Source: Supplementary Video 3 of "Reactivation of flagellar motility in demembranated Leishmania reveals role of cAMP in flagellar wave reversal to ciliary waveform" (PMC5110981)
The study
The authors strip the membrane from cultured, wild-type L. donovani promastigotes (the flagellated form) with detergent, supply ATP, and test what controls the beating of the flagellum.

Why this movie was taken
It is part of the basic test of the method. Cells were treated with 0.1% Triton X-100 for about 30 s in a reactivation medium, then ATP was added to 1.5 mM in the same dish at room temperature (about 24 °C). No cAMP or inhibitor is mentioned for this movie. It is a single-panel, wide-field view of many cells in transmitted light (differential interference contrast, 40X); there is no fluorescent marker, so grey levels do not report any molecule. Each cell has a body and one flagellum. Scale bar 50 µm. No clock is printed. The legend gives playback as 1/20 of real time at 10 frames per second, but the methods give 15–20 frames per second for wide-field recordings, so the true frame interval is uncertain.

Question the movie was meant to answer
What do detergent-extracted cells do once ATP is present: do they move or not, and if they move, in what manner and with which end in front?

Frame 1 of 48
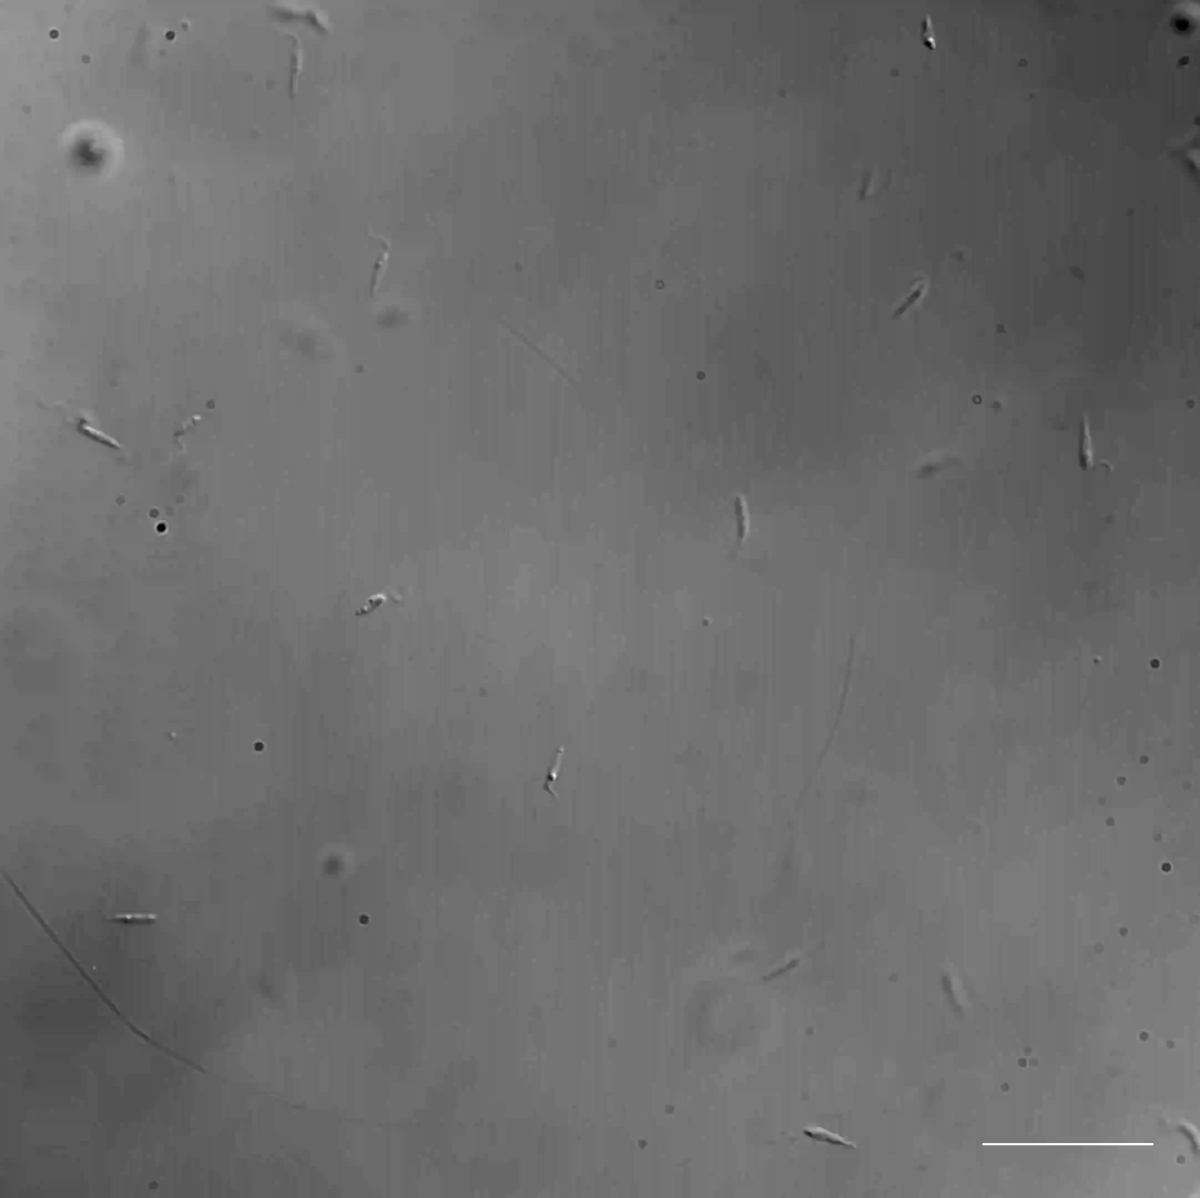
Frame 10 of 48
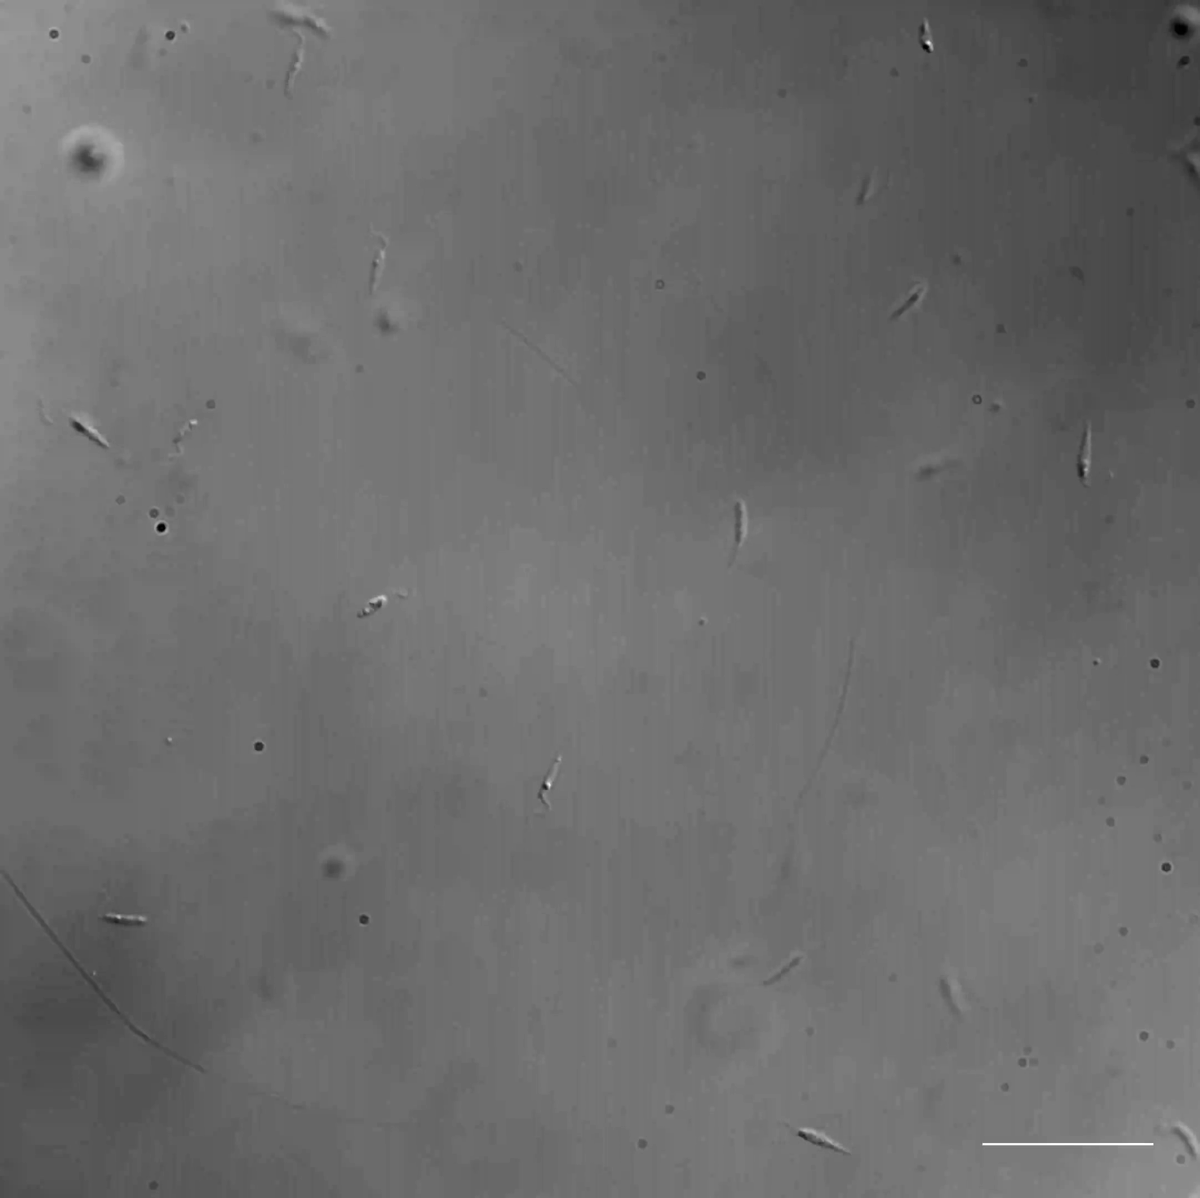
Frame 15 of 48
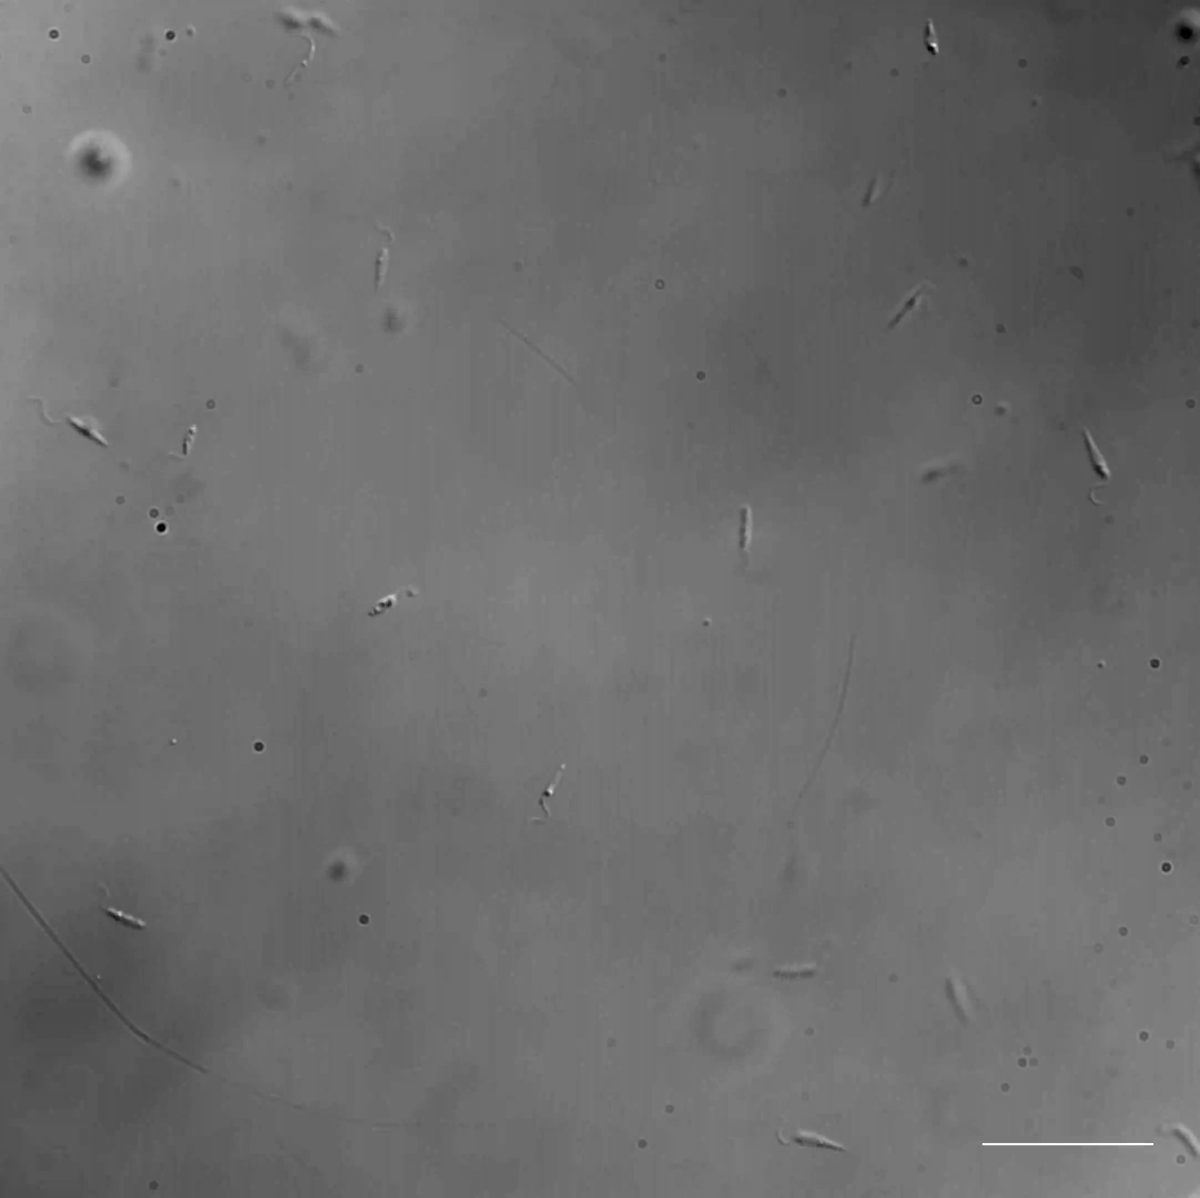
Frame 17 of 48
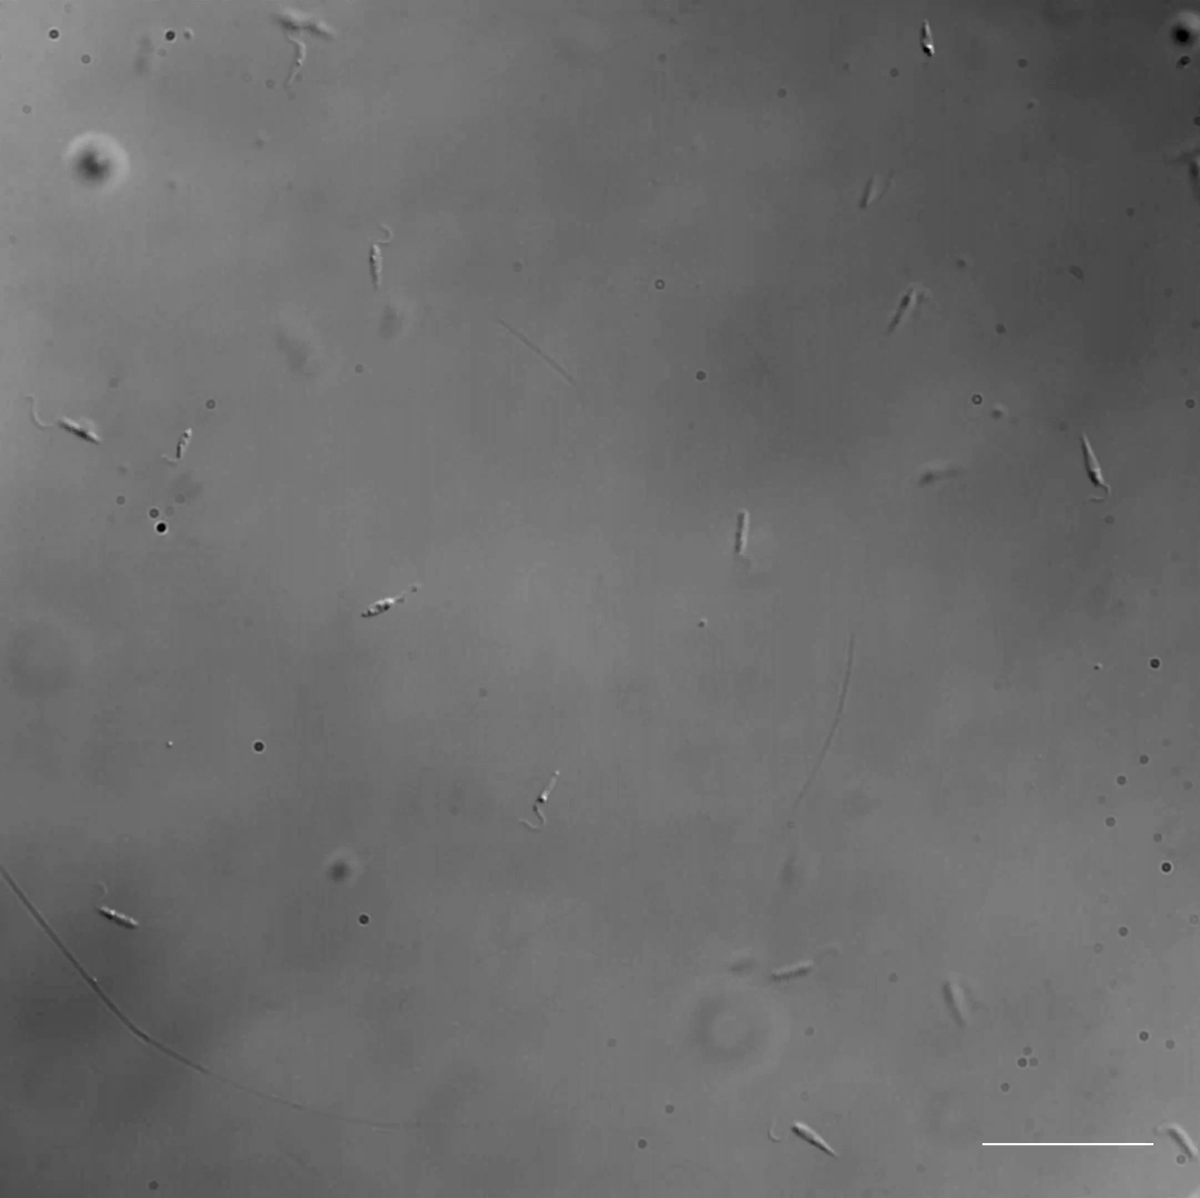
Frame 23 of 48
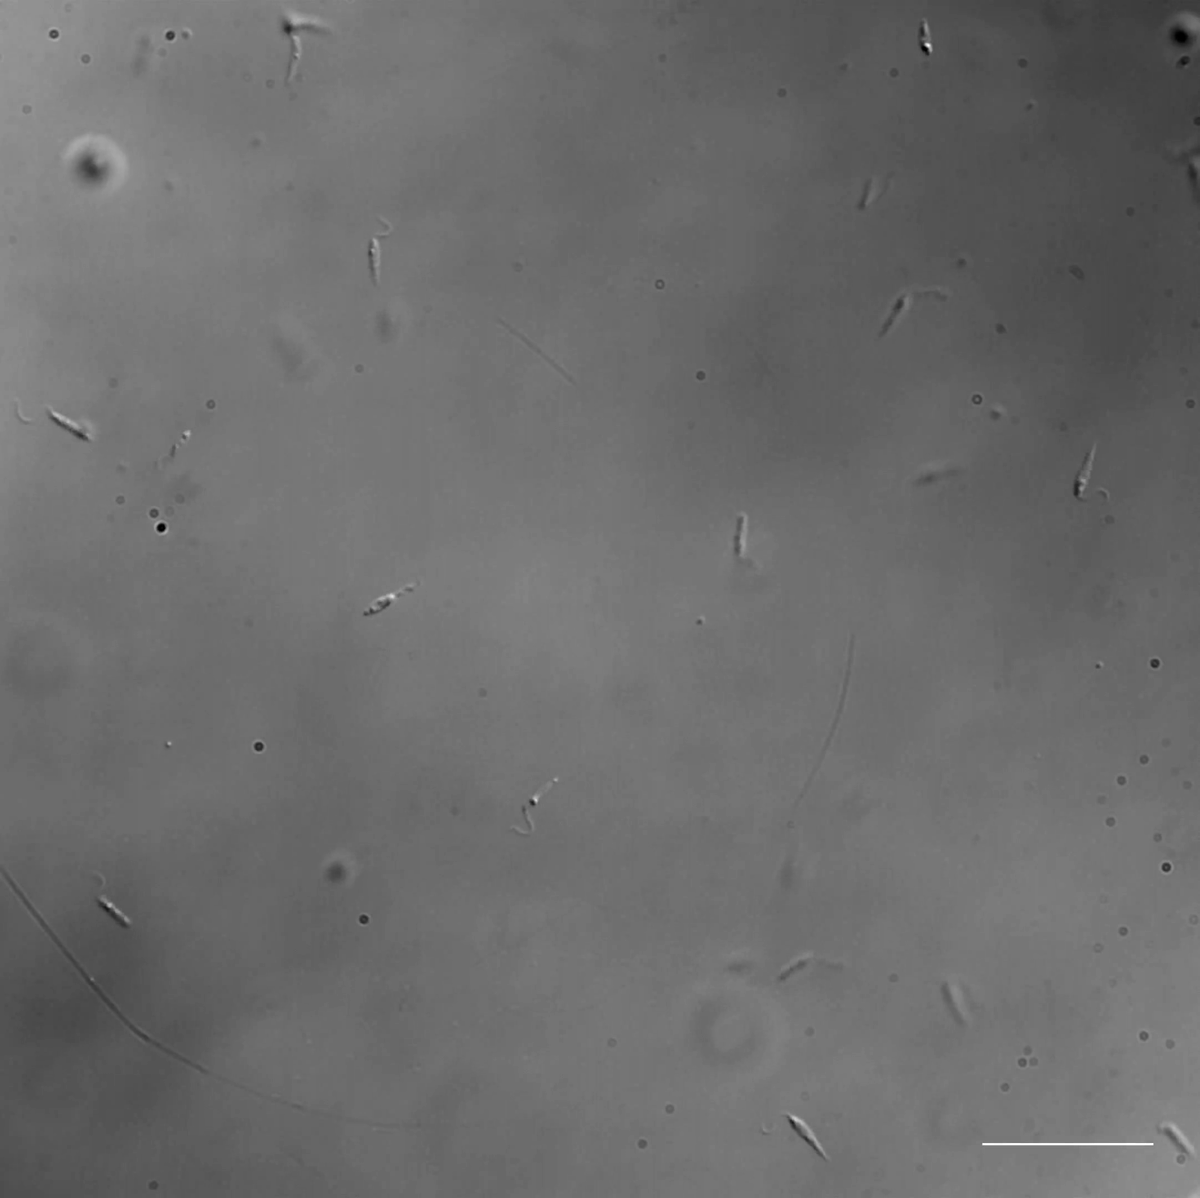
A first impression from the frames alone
Several separate models turn in the same rotational sense as they swim. Seen: under the rocking, the mean heading of four well-spaced models shifts clockwise as displayed. The lower-left cell goes from flagellum-left to flagellum-up. The below-centre cell's path bends from mostly downward to mostly leftward. The far-right cell's path bends from downward to down-left. The extremes of the scale-bar cell's rocking become steeper. The left and upper-left cells show no clear net turn, and the central and inner-left bodies swing and return. Earlier notes treated only the lower-left turn, and as an individual oddity. Established: swimmers near a wall can circle with a fixed handedness, and the 9+2 axoneme and paraflagellar rod are chiral. Inference: a built-in chirality or a wall effect may survive extraction. Four cells are too few to exclude chance. Translational drift of a few micrometres cannot produce a turn of about 110°, although local shear could add some rotation.

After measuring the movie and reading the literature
Some cells curve, but not all one way
Three of 11 revived Leishmania in this film turn clearly clockwise, one turns clearly the other way and seven show no significant turn; a sister film has mostly opposite turns, so a shared handedness is not shown, though a weak bias cannot be ruled out.

The test that would decide a shared handedness, turning sense in many cells at known height, cannot be run here. What can be counted does not support it: of 11 beating cells, 3 turn significantly clockwise, 1 counter-clockwise and 7 neither.

Detergent-stripped Leishmania swim flagellum-first once ATP is added. The first reader saw four cells bend clockwise. Three are confirmed: the lower-left cell turns about 105°, and the scale-bar and below-centre cells have trends of -43±15° and -32±9°. The far-right cell's -33±19° is within its rocking. The left cell, reported as not turning, goes the other way: +28±7° by contour and +24±9° when its ends are read by eye to avoid a dark spot. The file contains only 18 distinct images and no stage drift.

Across the 11 cells the median trend is -2° and neither test rejects zero (p=0.21, 0.14). Some measurements lean clockwise: the mean is -21° and 8 of 10 path-tangent changes are clockwise, though these lack errors and drift correction. The live cell of Video 5 and the cAMP-treated cell of Fig. 4c also turn clockwise. Against a common sense, two of three cells in Video 4 turn counter-clockwise by 32-40°, the third is near zero, and the Video 6 cell is counter-clockwise. Fixed arc marks suggest that Video 4 is not mirrored. The interval for the clockwise fraction, 0.23-0.83, leaves room for a moderate bias.

Flow is a poor explanation for the largest turn, since 10 of 12 immotile cells in Video 1 rotate less than about 10°, although that is another dish.

The best reading is inferred, not shown: each cell has a slight asymmetry and curves in its own direction. Live L. mexicana are known to follow curved paths without rolling, and their 3D tracks have no population chirality bias. Turning rates here are of similar size if the clip lasted 2-3 s, as Methods suggest. The lower-left cell may instead have used the base-to-tip turning beat, seen in a minority of cells without cAMP (Figs 3b and S3b); 18 images cannot show wave direction.

In the passages and figures viewed, the paper measures reorientation only for a cAMP-treated ciliary cell. What is left is small: curving in 4 of 11 membrane-stripped cells, cause untested.

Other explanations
1) Shared built-in or wall-induced handedness: about 0.1. For: 3 of 4 significant turners and 8 of 10 path tangents here are clockwise; Video 5 and Fig. 4c are clockwise. Against: the left cell (1 of 11), 2 of 3 cells in Video 4 and the Video 6 cell turn the other way; live L. mexicana tracks have no chirality bias. The deciding test, turning sense against height and nearest glass surface, cannot be run. 2) Asymmetric base-to-tip (ciliary) beating in the lower-left cell only: about 0.4 for that cell. For: hooked flagellum in many views and about 105° turn while moving only about 51 px; Fig. 4c shows 30-39° per ciliary beat; ciliary cells without cAMP are about 8% (Fig. 3b) and, read by eye, nearer 17% in Fig. S3b at 0 min. Against: wave direction cannot be read from 18 images of a possibly 19 Hz beat. 3) Passive flow or shear: about 0.05. The weakly moving out-of-focus body R3 rotates +2±2°; most immotile cells less than 10° (Video 1 is a different dish). A 14° passive rotation means small turns are less secure than the lower-left one. 4) Aliased rocking read as a trend: about 0.5 for the far-right cell, perhaps 0.2 for scale-bar and below-centre, small for lower-left. 5) Selection: the opposite left cell was left out of the first reading; this contributes.

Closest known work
Nearest: PMC5308837 (opened, passages): live L. mexicana follow curved paths without rolling over 1-3 s. Same: cells curve. Different: live, another species; turning sense not in the passages read. PMC8238501 (opened, passages): individual handedness without population chirality bias in live L. mexicana 3D tracks; opposes a common handedness but does not test circling at glass. PMC7595685 (opened, passages): the asymmetric beat has a fixed polarisation in the cell frame; on-screen sense should depend on which face is up (inference). PMC6737910 (opened, passages): beat-plane deviations suggested as a cause of curved paths. PMC6333917 (opened, passages): wall simulation with a planar beat; no circling in the passages read. PMC5110981 (source, opened): ciliary beats turn reactivated cells. PMC6615630 (not opened): motility mutants. LEFT AS NEW: only that curving is visible in 4 of 11 membrane-stripped L. donovani without added cAMP.

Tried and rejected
Drift registration (none). Repeated-frame check (18 distinct images). Contour overlays: tracks R4, T1 and C9 judged out of focus or unreliable and left out of the 11; their trends were -85±36, +19±10 and +28±25°. Upper-right, IL2 and R2 are kept but are dim or partly segmented. Left cell re-read by eye to remove the dark-spot problem (still counter-clockwise). Image handedness from fixed arc marks: Videos 1 and 3 share several in the same orientation; Video 4 shows one arc of the same sense, so its match is likely, not proven. Could not be run: height, nearest glass, roll, wave direction in this movie, larger sample. At least 6 significant turners, all one way, would be needed for p<0.05. Videos 2, 7 and 8 not opened. Scale bars of Videos 3 and 4 give different body lengths, so speeds are approximate.

